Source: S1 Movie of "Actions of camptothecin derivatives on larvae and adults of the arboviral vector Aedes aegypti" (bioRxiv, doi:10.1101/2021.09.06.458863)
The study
The authors put young larvae of the mosquito Aedes aegypti (New Orleans strain) in 96-well plates, add chemical compounds, and use an automated imaging system (INVAPP) to film the wells and quantify larval movement. They also test camptothecin on blood-fed adult females.

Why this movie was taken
It gives example wells from a test of three related compounds freshly prepared from solid material. Larvae were collected 18-24 h after hatching was started and dispensed at roughly 10 per well. Printed labels mark four rows of two wells each, top to bottom: DMSO (solvent-only control), camptothecin, rubitecan and topotecan, each compound at 100 µM. Filming was after 24 h of treatment. The image is greyscale with no fluorescent marker; larvae appear as dark shapes in the wells. There are 200 frames, 100 ms apart; the printed clock runs from 0.0 to 19.9 s and counts recording time, not treatment time. No scale bar is given.

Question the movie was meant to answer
How do the larvae look and move in each treatment compared with the solvent-only control?

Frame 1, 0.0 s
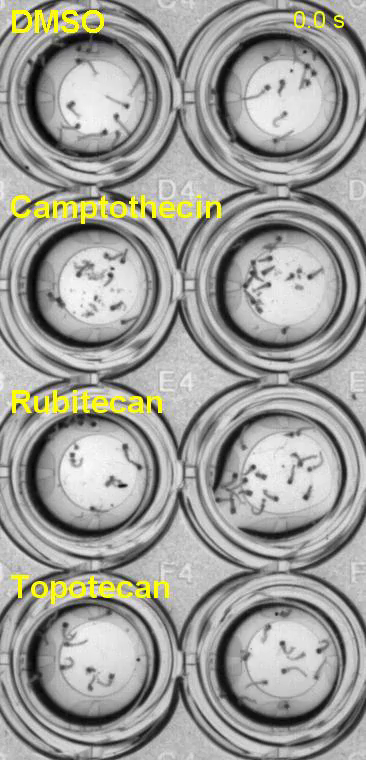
Each well holds about ten young *Aedes aegypti* larvae, each with a dark, sclerotised head capsule and a thin, translucent, segmented trunk. A healthy larva swims by contracting the body-wall muscles on alternate sides, which throws the abdomen from side to side. Between bouts it rests, grazes with its mouth brushes or hangs at the surface to breathe through its siphon. Movement therefore reports whether nerves, muscles and metabolism still work together.

Camptothecin and its relatives are known to trap topoisomerase I on nicked DNA, stalling transcription and causing breaks when replication forks collide with the complex. Because that target is not the neuromuscular system, any loss of movement after 24 h would probably be secondary to damage in growing tissues such as the gut, though the movie cannot test this.

In DMSO, many larvae hold long, extended trunks and are spread through the wells. In camptothecin, many bodies look shorter or crumpled and lie clustered among specks, which could be compound precipitate, food or larval debris. Rubitecan larvae are also partly clumped, while topotecan larvae are more dispersed and often curved. A bent body could be a swimming stroke or a fixed posture, so one frame cannot separate living, paralysed and dead animals; the coming seconds should.

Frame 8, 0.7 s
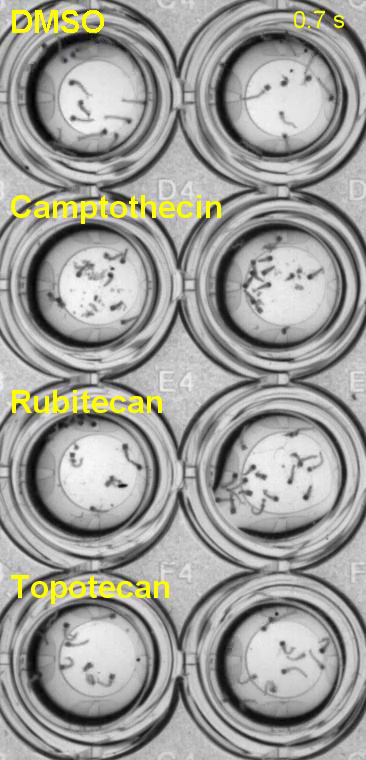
DMSO larvae are swimming in bouts, so motor circuits, body-wall muscle and energy supply are still working together. Several fold into tight C or S shapes, reverse the bend within one or two tenths of a second and end up elsewhere in the well, as expected from alternating contraction of the two sides. Others stay straight and barely shift, so stillness over this short interval does not by itself mean harm.

Topotecan larvae also flex and change position, most clearly in the right-hand well, so at least some of the curved bodies noted earlier belong to living, swimming animals. Camptothecin larvae keep the same postures and places in both wells, and most rubitecan larvae do too. Whole groups holding still together suggests paralysis, severe weakness or death rather than a shared rest, but 0.7 s is too short to decide. Topotecan's weaker effect could reflect poorer uptake or faster clearance of this more water-soluble relative, which is a guess.

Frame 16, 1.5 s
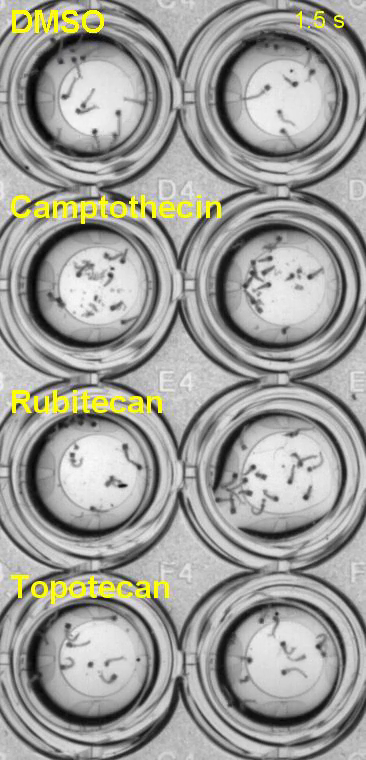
The DMSO larvae keep alternating strokes and pauses. One folds its trunk nearly double, straightens and folds again within about two tenths of a second, and is displaced as it goes. That rhythm needs motor neurons to excite left and right body-wall muscles in turn, with fast relaxation between. Another lies straight and still near the wall until 1.4 s, then abruptly bends out of that position by 1.5 s. Its stillness was therefore rest, from which an intact nervous system can launch a bout at once, while neighbours remain parked.

Topotecan larvae show the same repertoire: in both wells some animals bend, straighten and relocate, while several curved ones hold position. Their neuromuscular machinery evidently still works, though fewer or shorter bouts cannot yet be excluded.

No clear stroke appears in camptothecin or rubitecan, where bent and straight bodies alike keep their postures. This strengthens the case for lost motor output, but 1.5 s still cannot separate death from deep weakness.

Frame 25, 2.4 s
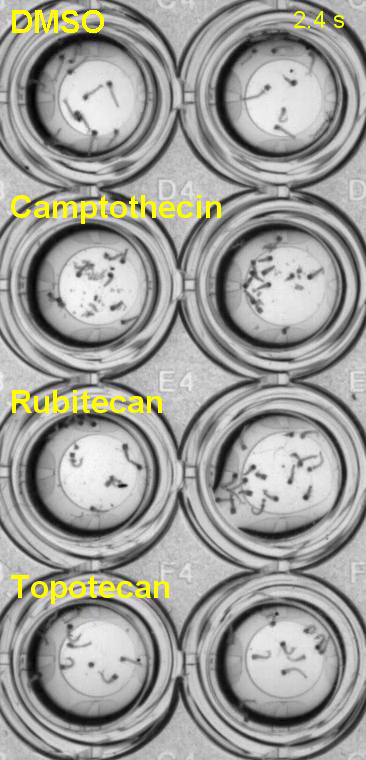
DMSO larvae now show two ways of moving. In the left well, one near the lower wall folds, holds straight for a few tenths of a second, then folds again and straightens in a new direction, so paired strokes are turning the animal. A neighbour keeps its trunk straight yet advances steadily head-first by about a body length. At this small size momentum from a stroke should fade quickly, so this glide is probably driven by the beating mouth brushes, which in other mosquito larvae are the main drivers of straight forward swimming (PMC4022429); the brushes are not resolved here, and water stirred by other swimmers could contribute. A straight trunk therefore need not mean rest.

Topotecan larvae still swim: in the right well one leaves the wall and crosses inward, while two central animals hold their places.

One rubitecan larva, parked straight beside another at the upper wall of the right well, suddenly bends at 2.2-2.3 s with nothing else moving near it. A stroke from rest like this points to live motor output. The other rubitecan bodies and all camptothecin bodies show neither strokes nor glides. If gliding reports feeding, its absence suggests mouthpart activity has failed in them too, though death remains unproven.

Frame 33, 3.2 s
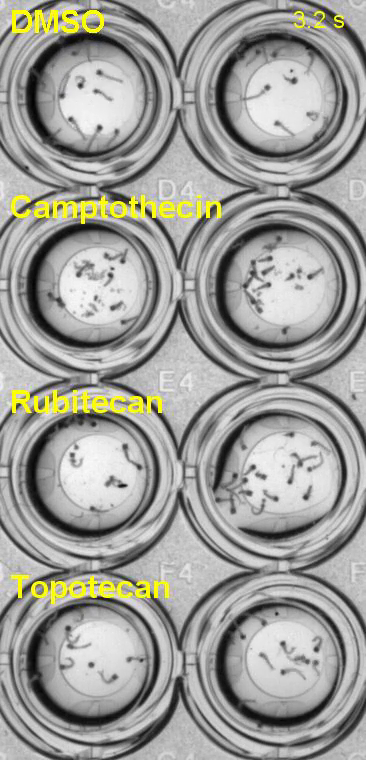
DMSO larvae keep converting alternating body-wall contractions into travel. In the left well a group of overlapping animals near the wall breaks up between 2.5 and 2.8 s. One larva then appears to cross inward by bending into an S, coiling almost head to tail, straightening and coiling again, each phase lasting about 0.1-0.2 s. Another holds straight once the group has parted, and two with tails toward the wall barely shift. Contact may have set off this bout, since touch sensors on the bristles can trigger escape, but it could equally be spontaneous.

Topotecan larvae combine strokes and pauses too: in the right well a curved animal straightens by 2.7 s, holds, then bends and moves inward by 3.1 s. In the left well, one near the wall flexes while several curved neighbours stay fixed, so impairment may differ between animals.

The rubitecan larva that bent at the upper wall now swims. From 2.6 to 3.1 s it folds repeatedly and travels over half a body length away from its parked partner, then holds still. Its motor circuits, muscles and energy supply therefore still work together, which rules out uniform death in that well. The other rubitecan bodies and all camptothecin bodies stay locked in place.

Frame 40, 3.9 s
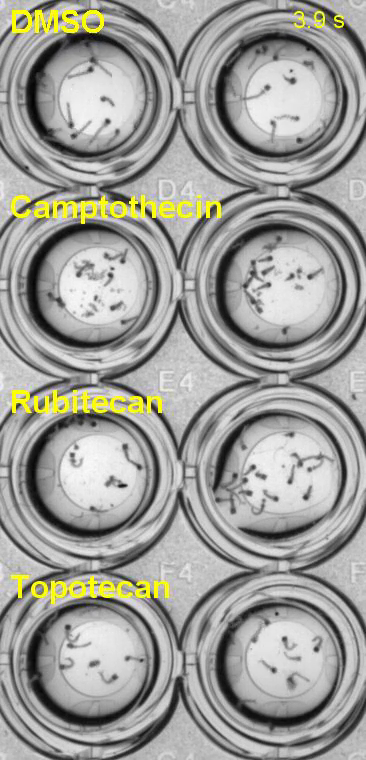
DMSO larvae again combine body-wall strokes with straight-bodied gliding. In the left well, a central larva folds at 3.3 s, swings its tail to the other side, holds straight from 3.6 to 3.8 s, then bends again with little head displacement, so these strokes mainly reorient it. A wall-side neighbour advances head-first by about a body length without visible bending. Others creep head-first in different directions while one stays parked. A shared water current should not push each animal along its own axis, so this strengthens the case for self-propulsion, probably by the unresolved mouth brushes.

In the right topotecan well, larvae flex and spread out from their group, showing that muscle and motor control persist, while many curved left-well animals hold their posture.

The swimming rubitecan larva makes another bout from 3.4 to 3.7 s, which carries it nearly half a body length onto the tails of an overlapping group, where it stops. The bodies it touches do not respond, so one animal with working muscles lies among others that show no motor output. Camptothecin bodies stay fixed, still consistent with paralysis or death.

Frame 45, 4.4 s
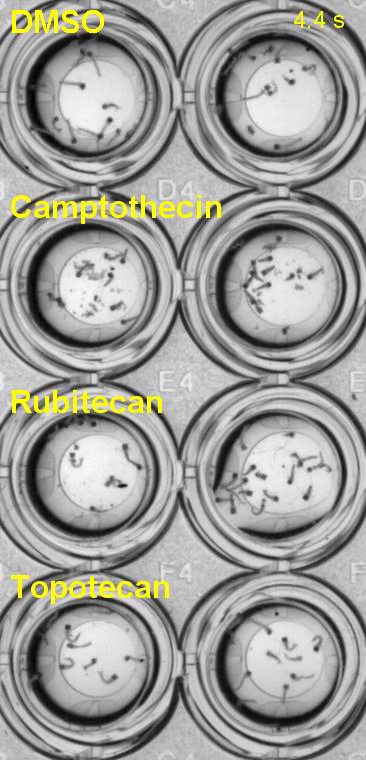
DMSO larvae keep using paired strokes to turn. In the left well, one near the top coils at 4.0-4.1 s, then straightens by 4.2 s with its head toward the centre and holds. The central larva extends, folds tightly at 4.2 s and partly reopens, staying almost in place. In the right well, a swimmer folds its way up beside the head of a straight, parked larva, which does not respond by 4.4 s. That slightly weakens my idea that contact sets off bouts, although they may be overlapping at different depths.

Topotecan larvae swim vigorously in the right well, coiling, straightening and relocating within tenths of a second. In the left well, one central larva opens from a compact bend while several hooked neighbours stay fixed, again suggesting uneven impairment.

The rubitecan swimmer rests on the overlapping group until 4.0 s, then strokes from 4.1 to 4.4 s and shifts by about a third of a body length across it. Its bouts start about 0.7 s apart, so it keeps a stroke-and-pause rhythm, with small gains per bout. The group beneath does not stir. Camptothecin bodies remain fixed.

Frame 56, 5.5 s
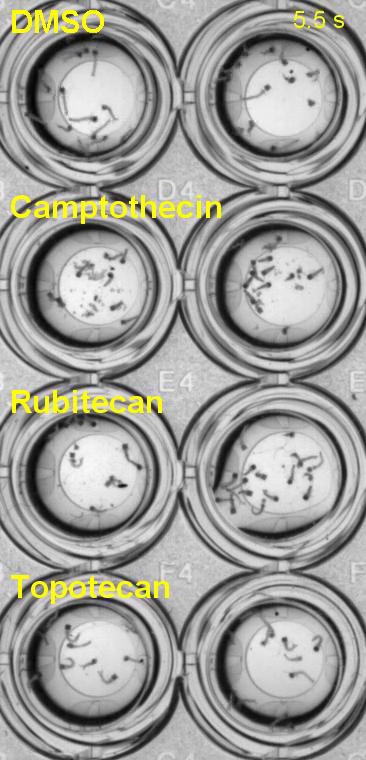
DMSO larvae run through a whole sequence of stroke, glide and re-stroke. In the left well, the straight larva that had turned toward the centre launches a bout, bending at 4.6-4.8 s, then appears to straighten by 5.0 s and creep head-first to 5.5 s without bending. A second straight larva leaves the wall side, advancing head-first until it nears the coiling central one at 5.0 s. By 5.1 s two bodies are coiled side by side, then cross and separate. This timing revives contact as a bout trigger, probably through touch-sensitive bristles. In the right well, though, the parked larva stays still while the swimmer leaves its head, so contact alone is not always enough.

Topotecan larvae in the right well leave the centre, some apparently for the wall, while the hooked left-well animals barely change.

The rubitecan swimmer makes a longer bout from 4.8 to 5.1 s and travels more than half a body length off the overlapping group, which keeps exactly the shape it had before. This separates one live swimmer from neighbours that stay inert even when another animal strokes on top of them. Camptothecin bodies remain fixed, including beside one another, with no sign of coordinated muscle activity.

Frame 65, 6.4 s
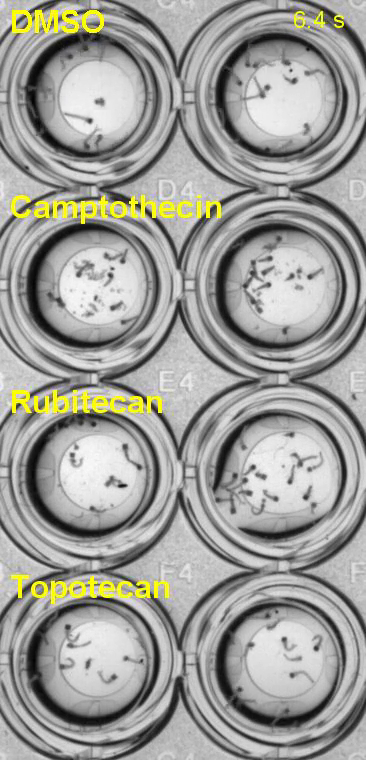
DMSO larvae steer around one another as well as swim. In the left well, the straight larva that had glided inward now holds almost still, while the coiling neighbour unfolds by 5.8 s and approaches until their heads nearly meet at 6.0-6.1 s. The newcomer then swings away, pointing its tail in a new direction by 6.2 s, and coils again at 6.4 s; the straight one does not respond. Touch on head bristles could trigger such a turn, but the differing responses suggest that internal state, perhaps feeding versus swimming, also gates bouts.

In topotecan, one larva in the right well folds and reaches the upper wall by about 6.1 s, and one central left-well animal flexes, while its hooked neighbours stay fixed.

The rubitecan swimmer strokes from 5.6 to 5.9 s, passes a short, motionless body and is extended toward the lower wall by 6.0-6.1 s, nearly a body length on, then folds again at 6.3-6.4 s. It can therefore propel itself across the well, pausing a few tenths of a second between bouts. Camptothecin bodies remain motionless.

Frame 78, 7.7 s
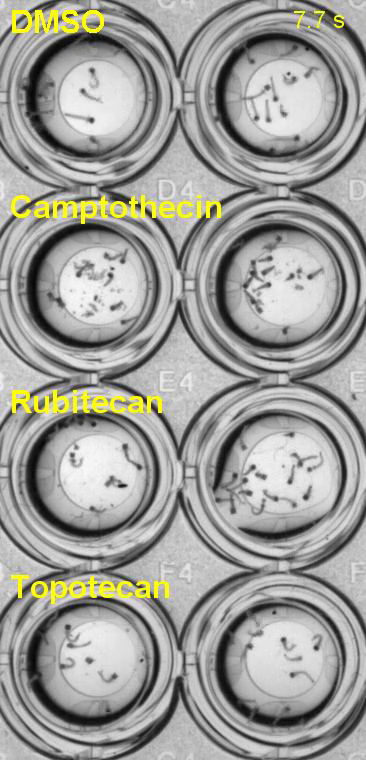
DMSO larvae change heading in discrete strokes separated by still pauses. In the left well, the coiled larva opens by 6.5 s and keeps almost the same heading until 7.0 s. It folds at 7.1 s, points in a new direction by 7.2 s, holds to 7.5 s, then folds and turns again at 7.6 s. Brief contractions of the body wall, each over in about 0.1-0.2 s, thus set direction, and the straight larva it met still holds its place. In the right well, two larvae advance head-first side by side from about 7.0 s, covering over half a body length without bending. A parked neighbour almost touching them is not displaced, which favours self-propulsion, but a third straight larva advances the same way, so a shared flow above a bottom-resting neighbour remains possible.

One topotecan larva in the right well swims in from the upper wall, extends by 7.0 s and coils back near the wall by 7.6-7.7 s; one in the left well reaches the wall. Hooked neighbours stay fixed.

The rubitecan swimmer coils at 7.0-7.2 s, crosses to the lower middle of the well and lies extended from 7.4 s. Since leaving the upper wall it has gone about two and a half body lengths in five seconds, in bouts about 0.7 s apart. The other rubitecan bodies and all camptothecin bodies do not move.

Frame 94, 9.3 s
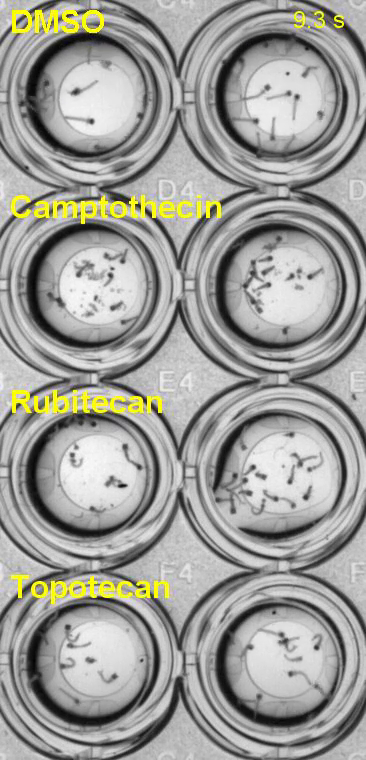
DMSO larvae gliding side by side now part ways, which supports self-propulsion. In the right well, the pair described earlier glides head-first toward the lower wall without bending. One stops advancing by about 8.8 s, while the other continues to the wall by 9.3 s. Meanwhile another straight larva enters from the side wall across their path, so no common current explains all three. Mouth-brush thrust remains the likely motor, though the brushes are unresolved. A fourth glider meets a larva head-on at 8.5-8.8 s, then swings its trunk roughly a quarter-turn by 9.0 s. The speed suggests a body-wall stroke, perhaps triggered by head contact. In the left well, the straight larva stays parked throughout as a neighbour folds and extends nearby.

Topotecan swimmers persist: in the right well one coils near the upper wall at 8.8 s and extends inward, and in the left well one uncoils along the lower wall. Hooked neighbours barely change.

The rubitecan swimmer rests, extended. In the left rubitecan well, one larva near the lower rim has slowly drawn up its tail over the last several seconds while its head stays put. This is tens of times slower than a stroke, so it may be weak muscle tone without coordinated bouts, or passive bending. Camptothecin bodies remain motionless.

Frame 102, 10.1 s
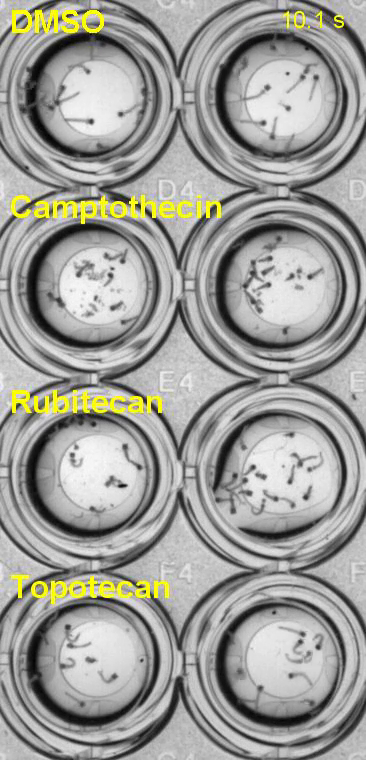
Topotecan larvae now show the head-first glide so far noted only in DMSO, so their propulsion is not limited to body-wall strokes. In the right well, a straight larva advances by about two thirds of a body length over 0.8 s without bending. A curved animal touching its head travels the same way without changing shape and is probably being pushed, whereas the hooked animal ahead and the curved one below hold their places, which argues against a shared current. If mouth brushes drive the glide, feeding-type movement probably persists too. Its neighbour folds, extends by 9.7 s, holds straight for about 0.3 s and coils again by 10.1 s. Another, parked until 9.8 s, suddenly bends and leaves its spot, so some still topotecan larvae are resting rather than paralysed. The hooked left-well animals remain unresolved.

In DMSO, the central left-well larva shifts head-first to the wall-side group, and two right-well larvae travel toward the upper wall, while the long-parked left-well larva still rests.

Camptothecin bodies do not move. The rubitecan swimmer has now rested for over two seconds and the other rubitecan bodies show no strokes.

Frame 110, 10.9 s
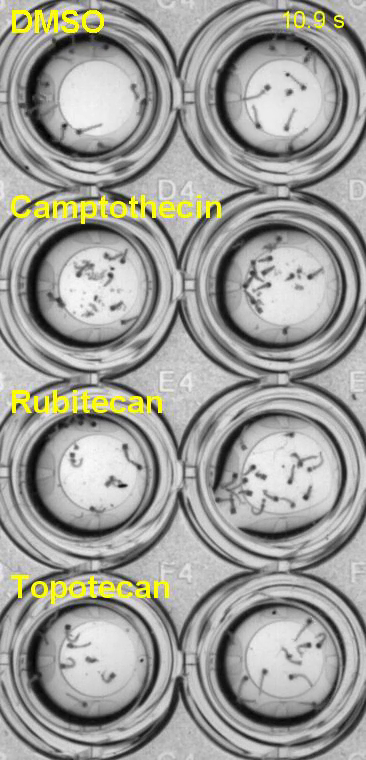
DMSO larvae now give the clearest case yet of contact ending a rest. In the left well, a straight larva glides head-first for over a body length in about 0.5 s, until its head is beside that of the long-parked larva by 10.6 s. The parked animal begins sliding tail-first as they close, perhaps pushed by the other's body or mouth-brush flow. It bends by 10.8 s and has swung its trunk aside and moved off by 10.9 s, while the glider slows and stays straight. Touch-sensitive head bristles probably triggered this escape stroke, though the timing could be chance. Its earlier indifference to a neighbour suggests that contact strength or internal state sets the threshold.

Topotecan larvae keep mixing both modes in the right well: the grouped animals flex and change orientation while another advances inward from the wall. One hooked left-well larva seems to tighten its curve, so at least some of these fixed-looking animals probably retain muscle activity.

Camptothecin and rubitecan bodies remain still.

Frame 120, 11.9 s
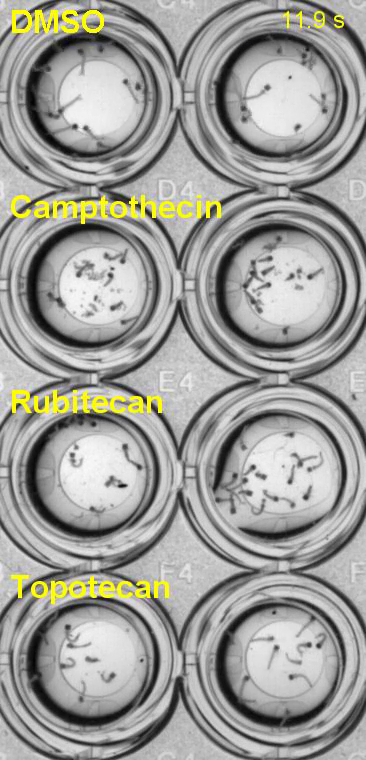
DMSO larvae again respond unequally when they meet. In the right well, a newcomer advances along the side wall from 11.4 s until its head lies near the tails of two straight larvae by 11.7 s. One, which had been gliding slowly head-first, has folded beside the newcomer by 11.9 s, while the other never moves. Contact could have set off the fold, with internal state gating the response, but touch is not resolved. A third straight larva shortens at 11.2 s and stays compact for 0.7 s. That outlasts the strokes seen so far, so it may have tilted vertically, as in diving or hanging from the surface, rather than stayed contracted.

In the right topotecan well, one straight larva glides head-first by about three quarters of a body length from 11.0 s and is still advancing at 11.9 s, without a bend, while another unfolds and stays straight from about 11.5 s. Stroke, glide and rest therefore all persist, and the glide outlasts any momentum a stroke could give. Most hooked left-well neighbours hold position.

Camptothecin and rubitecan bodies show no strokes, and the rubitecan swimmer remains at rest.

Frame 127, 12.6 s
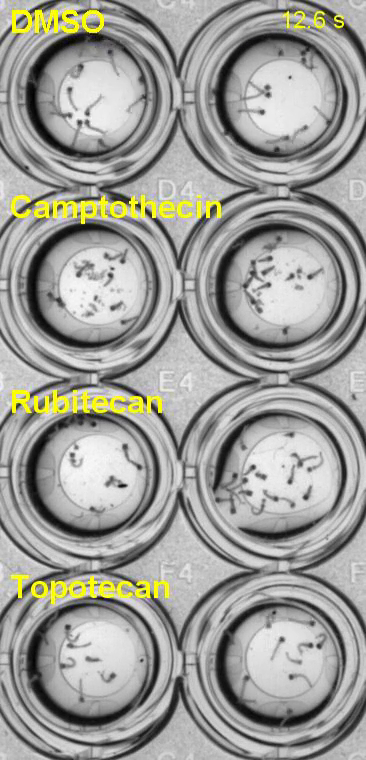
DMSO larvae show how a stroke and a glide combine into one trip. In the right well, a larva folded against the side wall opens by about 12.0 s, straightens, and then advances head-first by most of a body length by 12.6 s without bending. The body-wall muscles appear to set its direction, with mouth-brush thrust probably carrying it on. Another larva has brought its head beside that of a parked one, which does not respond. That parked animal has not moved since filming began, so it may be unable to respond and says little about contact. In the left well, a body compact at 12.2 s is straight by 12.4 s and then holds. Several heads now converge there with trunks radiating outward, perhaps around food, though chance crowding is equally possible.

In topotecan, one right-well larva leaves its place in the centre. In the lower left well, a larva that swam in earlier finishes a stroke, opening from a bend and lying straight by about 12.0 s. Its curve was therefore momentary, and it does not show that the hooked neighbours can straighten; most of them stay fixed.

Camptothecin and rubitecan bodies show no strokes, so neither treatment shows renewed swimming.

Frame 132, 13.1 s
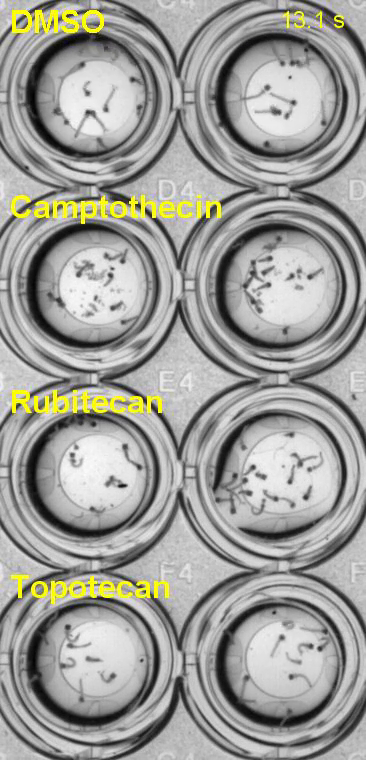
DMSO larvae are leaving their head-to-head gathering by stroking, while two stay behind. In the left well, a straight larva bends at 12.8 s, is tightly folded at 12.9 s and by 13.0 s is straight again farther toward the centre, where it holds. Its body wall thus contracts and relaxes fully within about 0.3 s. Two neighbours keep their heads together, so the gathering may mark a shared food patch, though chance crowding remains possible.

In the right well, one of two parked larvae glides head-first by about a body length without bending, while the larva beside it stays put, again favouring self-propulsion over a current. Two others near the lower wall fold at 12.9 s and swim up beside a straight larva's head, which has not visibly responded by 13.1 s.

One right-well topotecan larva extends along the upper wall, then folds by 13.1 s; most left-well animals hold position. Camptothecin and rubitecan bodies show no clear strokes or glides.

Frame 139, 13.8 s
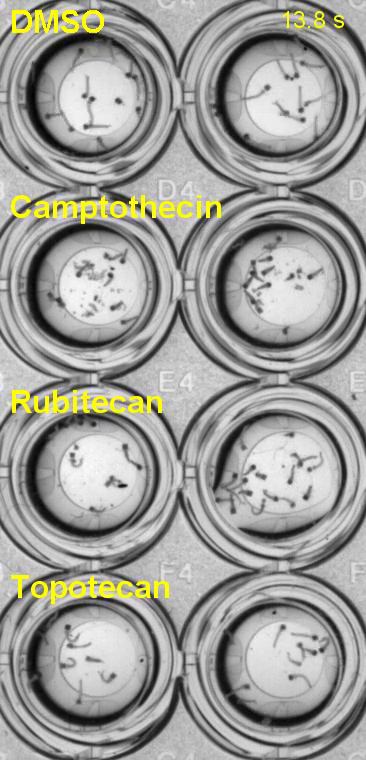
DMSO larvae break up their head-to-head gathering by stroking, without needing contact from a third animal. In the left well, a curled neighbour has straightened by 13.2 s with its head toward the pair, then stays nearly in place. Both members of the pair bow their trunks at 13.3 s while it is still most of a body length away, and one is coiled into a ring by 13.4 s. By 13.8 s one has uncurled with its head beside the neighbour's, which stays straight, while the other lies turned below. Mutual touch, water movement or spontaneous motor activity could each have started this, and the departure weakens the idea of a food patch holding them. Another larva shortens at 13.4 s and stays compact to 13.8 s, perhaps tilted vertically.

In the right topotecan well, a straight larva advances head-first by about a third of a body length, while the one folded by the upper wall opens and joins animals at the side. Camptothecin and rubitecan bodies show no movement.

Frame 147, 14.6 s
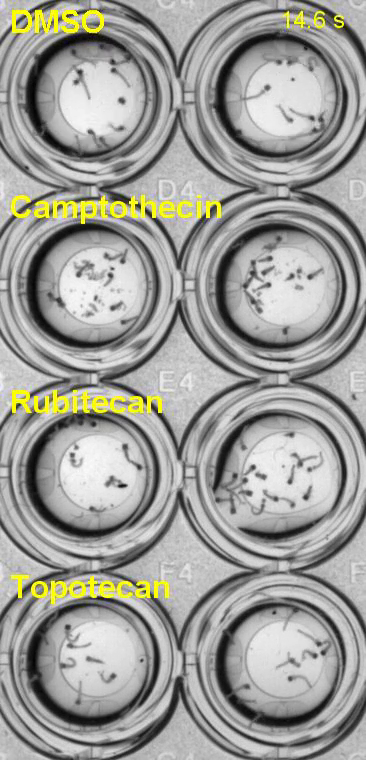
DMSO larvae again respond differently to close contact, this time at opposite ends of the body. In the left well, a newcomer folds its way along the lower wall from 14.1 s and straightens by 14.3 s with its tail almost touching that of a straight, parked larva. The parked animal is coiled by 14.5 s and has left by 14.6 s. Tail bristles may have triggered the stroke, although a spontaneous bout is possible. Meanwhile a straight larva glides head-first by about three quarters of a body length. The neighbour at its head makes one quick fold at 14.0 s, reopens facing the glider, and from 14.2 s shifts tail-first without further bending, probably pushed by the glider's body or mouth-brush flow. The compact larva nearby has kept its shape for over a second, which favours a vertical posture over sustained contraction.

In the right topotecan well, a straight larva glides head-first to the upper wall without bending, over roughly two thirds of a body length or more, while one animal in the side group flexes and moves off. Both modes of propulsion therefore persist. Most left-well animals hold still. Camptothecin and rubitecan bodies show no movement.

